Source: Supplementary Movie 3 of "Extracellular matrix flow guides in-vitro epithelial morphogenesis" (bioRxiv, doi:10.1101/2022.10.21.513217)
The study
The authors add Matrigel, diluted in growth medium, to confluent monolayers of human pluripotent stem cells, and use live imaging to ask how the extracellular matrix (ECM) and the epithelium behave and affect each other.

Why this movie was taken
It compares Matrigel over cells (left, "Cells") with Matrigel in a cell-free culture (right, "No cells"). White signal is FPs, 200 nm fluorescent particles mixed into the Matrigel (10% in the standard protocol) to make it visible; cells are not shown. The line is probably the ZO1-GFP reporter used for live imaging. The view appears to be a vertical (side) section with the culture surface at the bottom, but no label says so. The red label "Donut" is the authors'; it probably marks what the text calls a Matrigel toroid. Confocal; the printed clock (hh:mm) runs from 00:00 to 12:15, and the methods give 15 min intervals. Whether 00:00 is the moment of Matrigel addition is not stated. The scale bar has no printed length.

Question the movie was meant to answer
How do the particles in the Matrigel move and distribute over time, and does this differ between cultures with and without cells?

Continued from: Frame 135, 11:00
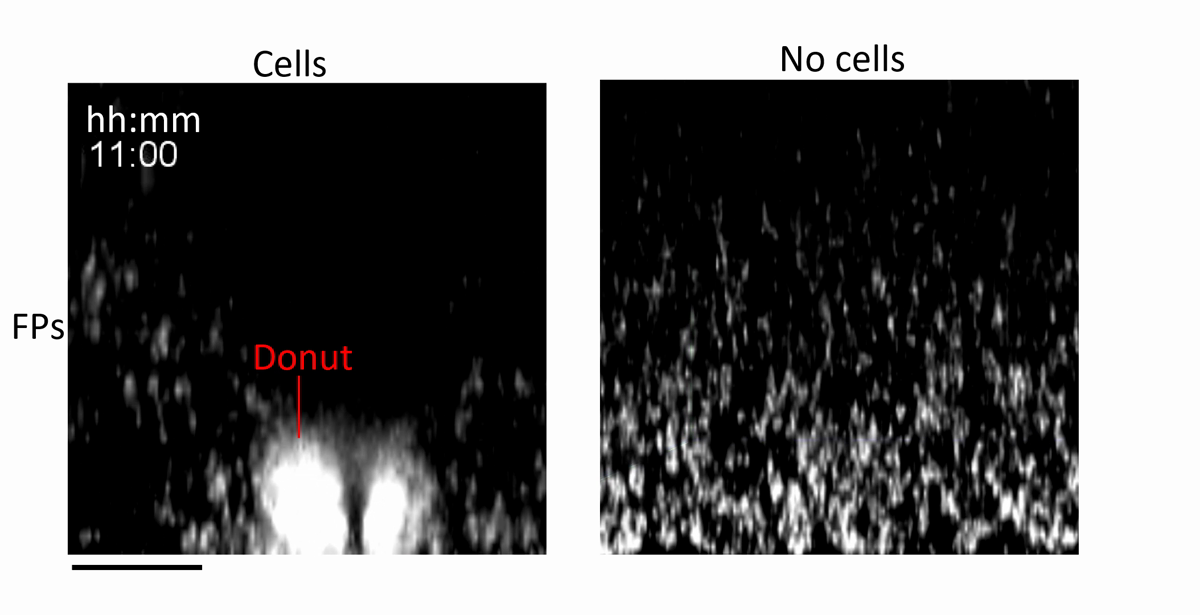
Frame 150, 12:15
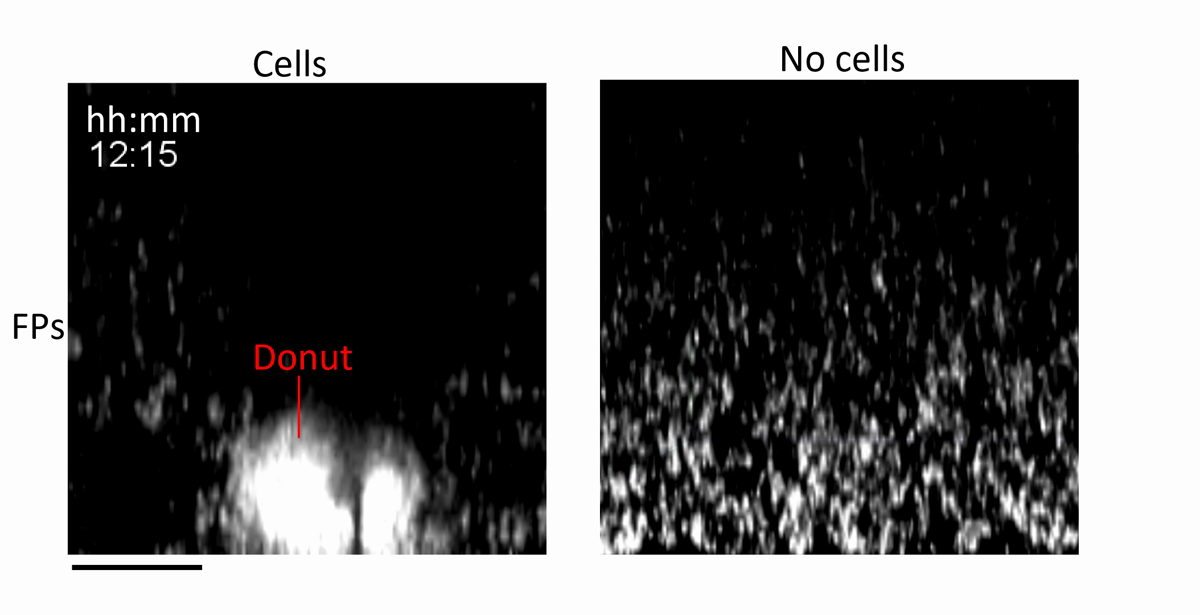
Over cells, the toroid's broader lobe is growing again, probably because cells feed it nearby matrix, so the tightening I described at 11:00 reverses on that side and the toroid's dense area rises by about a fifth. The lobe's outer flank spreads outward from 11:30, and a foot of dense matrix then pushes inward along the base, nearly sealing the cleft there by 12:00. A dim pocket stays open above the foot, and the narrower lobe barely changes. A shift of the section could contribute, but it would have to alter the two lobes very unequally.

Beside the growing lobe, basal clumps keep moving inward through 12:00 and leave bare space behind them, while matrix remains against the toroid and sparse upper clumps sit lower. The flow and the lobe's growth on the same side support local gathering, although saturation hides the final step into the core. Opposite, the basal layer brightens around 11:30 to 11:45, then becomes patchy.

Without cells, matrix stays spread across the base with no sideways flow and no focus. By the movie's end, directed basal flow, concentration and continual reshaping are seen only over cells, but the force behind them remains inferred.

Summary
Over the human pluripotent stem cell epithelium, Matrigel flows along the base into a dense toroid that is continually reshaped; without cells it only settles. Cells probably bind the matrix through integrins and gather it by contraction or movement, but neither cells nor forces are visible. At 00:00 the toroid already exists as two lobes around a narrow gap. It takes in a basal foot and becomes one mass by 01:15, rounds into a dome by 02:30, and has a much broader core by 04:15. Its dense area peaks near 05:15, at about twice the starting value, then falls by over a third to 10:15 as it opens from an arch over a basal cavity (06:00 to 08:15) into two lobes separated by a tall cleft (10:30). The lobes draw together by 11:00; one then spreads and nearly seals the cleft at its base (12:00). Basal inflow is uneven: steady on one flank early, faltering around 07:00 to 08:15, and fastest on the other flank from about 09:15. The cell-free matrix keeps its basal clusters and void; its fine detail changes from 10:30, probably a small section shift.

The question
The movie answers much of it. With cells, particles concentrate in one basal toroid with sparse surroundings; without cells they stay spread across the whole width, denser toward the base (compare 00:00, 04:15 and 12:15). Movement differs too. Over cells, basal clumps on both flanks converge on the toroid; one can be followed from 00:00 to near its fringe at about 04:00, at about a quarter of the starting toroid width per hour, and late clumps move about three times faster. Higher matrix shows no such convergence. Without cells there is no sideways flow, only slow sinking that is faster higher up and almost nil at the base. Saturation hides final entry into the core and prevents measuring how much matrix is added, material can cross the section, initial formation is missed, and only one field of each condition is shown.

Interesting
1. Upper matrix sinks roughly twice as fast over cells as without, and the particle-poor zone above the toroid, though it narrows at first, is broader at 12:15 than at 00:00. Cells may draw matrix down to feed the basal flow, or dense matrix may block light from deeper planes. Moderate confidence in the faster sinking, low in depletion of the zone. Imaging from the opposite side, or adding a uniform dye to the medium, would test the second.

2. A basal gap reopens as a thin slit by 04:15, is a clear cavity from about 06:00, and changes shape. It could hold a mound of cells, or medium. A top-view movie from the same study shows a ring whose particle-poor centre stays open for over twelve hours, so a real hole is likely, but its contents are unknown. Full volumes with membrane and ZO1 labels, at unsaturated exposure, would show what fills it.

3. The lobes tighten and spread unequally, with reversals (07:00 to 08:15, 11:00 to 12:15), and inflow stalls and resumes. Local cell forces may fluctuate around the ring, though section shifts could contribute. Low to moderate confidence. In kidney epithelial sheets under a collagen overlay, blocking integrin β1 slows the inward migration of folding cells (PMC4149355). Volume tracking with labelled laminin, with and without myosin inhibition or integrin β1 blockade, would test this and whether the particles faithfully report matrix.

